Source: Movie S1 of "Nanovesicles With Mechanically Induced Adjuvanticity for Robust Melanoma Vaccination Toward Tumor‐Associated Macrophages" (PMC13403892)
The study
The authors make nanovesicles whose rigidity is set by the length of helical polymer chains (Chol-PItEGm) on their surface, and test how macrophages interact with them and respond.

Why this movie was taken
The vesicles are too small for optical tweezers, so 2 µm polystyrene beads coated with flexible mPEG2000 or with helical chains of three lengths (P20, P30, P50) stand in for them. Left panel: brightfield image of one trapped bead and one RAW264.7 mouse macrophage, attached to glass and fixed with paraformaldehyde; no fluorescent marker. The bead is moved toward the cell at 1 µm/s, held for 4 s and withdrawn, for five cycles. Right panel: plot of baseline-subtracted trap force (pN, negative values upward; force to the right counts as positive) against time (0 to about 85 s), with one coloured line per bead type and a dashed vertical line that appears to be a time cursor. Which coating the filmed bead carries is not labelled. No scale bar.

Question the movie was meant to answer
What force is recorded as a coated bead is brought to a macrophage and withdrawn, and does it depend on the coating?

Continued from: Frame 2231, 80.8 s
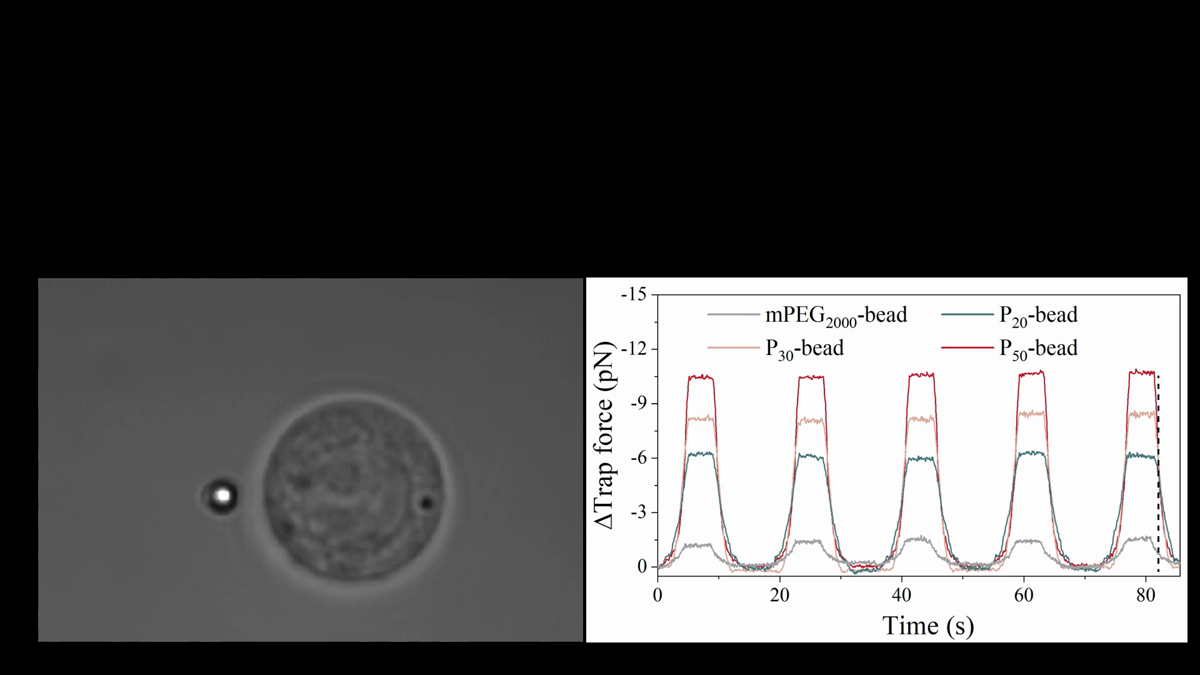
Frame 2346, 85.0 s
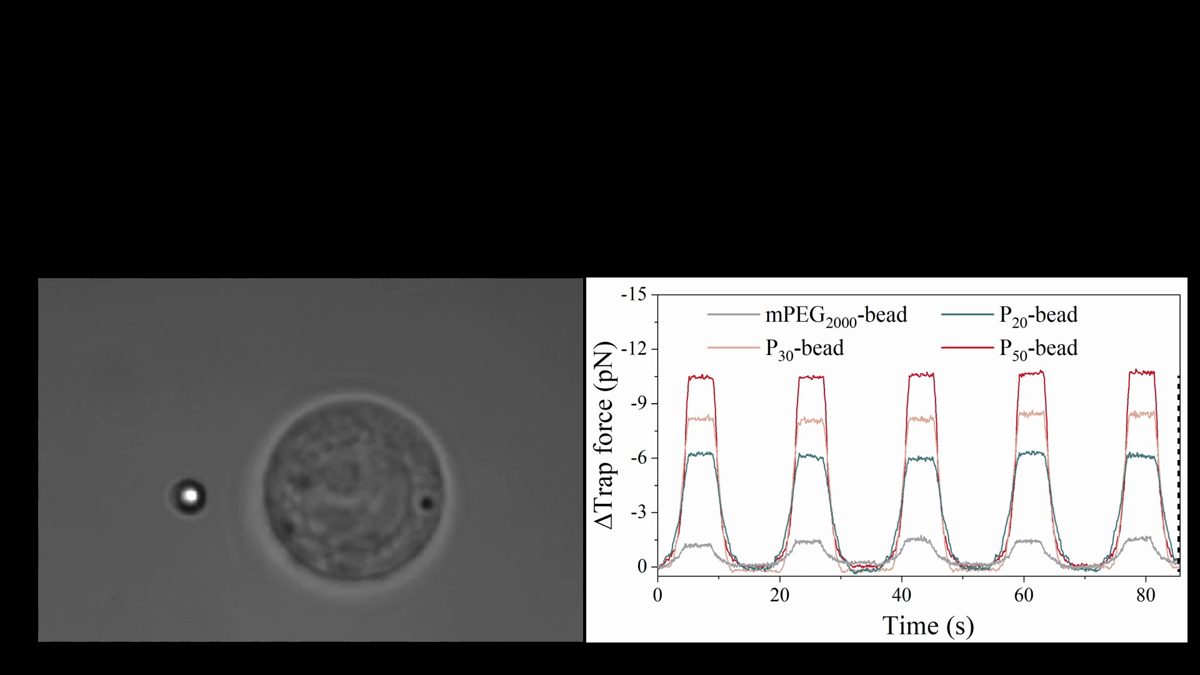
The macrophage is clear of the bead after its fifth encounter, and five holds have left no visible attachment or dent in its fixed margin. Its granules also keep their places, except for the one far from the bead that moved slightly after the first hold. The bead recedes evenly by about 3 µm and parks around 84 s, with no lag, recoil or strand.

On the plot's clock the helical-bead forces fade without a rupture step, P20 lasting longest. P20 ends near −0.4 pN and mPEG2000 near −0.2, while P30 is close to zero. The record stops too soon after the bead parks to separate unfinished settling from drift, but the parked cell and bead show no sign of adhesion. The cursor's lead shrinks to about 0.5 s, so plot and video match only to within about half a second.

Overall, a passive cell surface gives a repeatable, reversible force ranked mPEG2000 < P20 < P30 < P50 at the hold. Steric repulsion by stiffer or longer chains is plausible, but the sign convention, the gap still visible at the hold, the micron-scale reach and the single trace per coating leave it unproven. How a living macrophage would respond is not tested here.

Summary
A macrophage presents a glycocalyx and membrane over an actin cortex, but this cell is paraformaldehyde-fixed, so only its passive surface is probed. A polymer-coated bead, standing in for a vesicle, approaches it five times. The bead travels about 4 µm at a steady drive, stops just short of the visible margin by about 5, 23, 40, 58 and 75 s, and is held for about 4 s. It withdraws from about 9.5, 27, 44.5, 62 and 79.5 s. The margin never visibly dents, cups the bead or draws out a strand. The outline matches at 0 and 85 s; one granule far from the bead moves slightly. The whole cell image shifts about 40 nm toward the bead on each approach and returns, roughly in step with bead travel, so stage or optical coupling is its likeliest cause. In the traces, force rises gently, then steeply for the helical coatings, stays nearly flat during each hold and decays without rupture steps. The load therefore mostly depends on bead position and is reversible. Steric repulsion between the coating and the cell surface is a plausible cause, but contact is not resolved.

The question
Partly answered. At the holds, the plotted force is about −1.2 to −1.5 pN for mPEG2000, −6 for P20, −8.2 for P30 and −10.5 for P50, in the same order over five cycles (whole plot, visible from 0.0 s; second approach at 22.7 s, releases at 45.7 and 63.6 s). The recorded force thus differs with coating and rises with helical chain length. Whether coating causes this is less certain: there is one trace per coating, only one unlabelled bead is filmed, and hold gaps or cells may have differed. Negative force would mean repulsion if it is the cell's force on the bead, but attraction if it is the trap's restoring force.

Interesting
First, force begins across a gap of microns, and P20 exceeds P50 there in every cycle, reversing the hold ranking. Unseen protrusions, a thick pericellular coat (alveolar macrophages carry hyaluronan, PMC6281886) or optical disturbance by the cell could explain it. I am confident of the pattern but not its cause. Test with bare beads, hyaluronidase, electron microscopy and a cell-sized transparent object.

Second, five holds leave no detectable adhesion, although aldehyde-fixed surfaces can be sticky. The coating may prevent binding, or the surfaces may never touch: on the scale set by the drive speed, up to about a micron separates the bead from the optical margin. Confidence is moderate that no strong bond forms, low on why. Test with bare and ligand-coated beads, closer and longer holds, and measured contact.

Third, the helical plateaus show little relaxation over 4 s, suggesting an elastic response, perhaps because fixation removes cortical flow. Confidence is low, since drift is comparable to any small change. Test by varying speed and hold time, and comparing live, actin-inhibited and fixed macrophages.

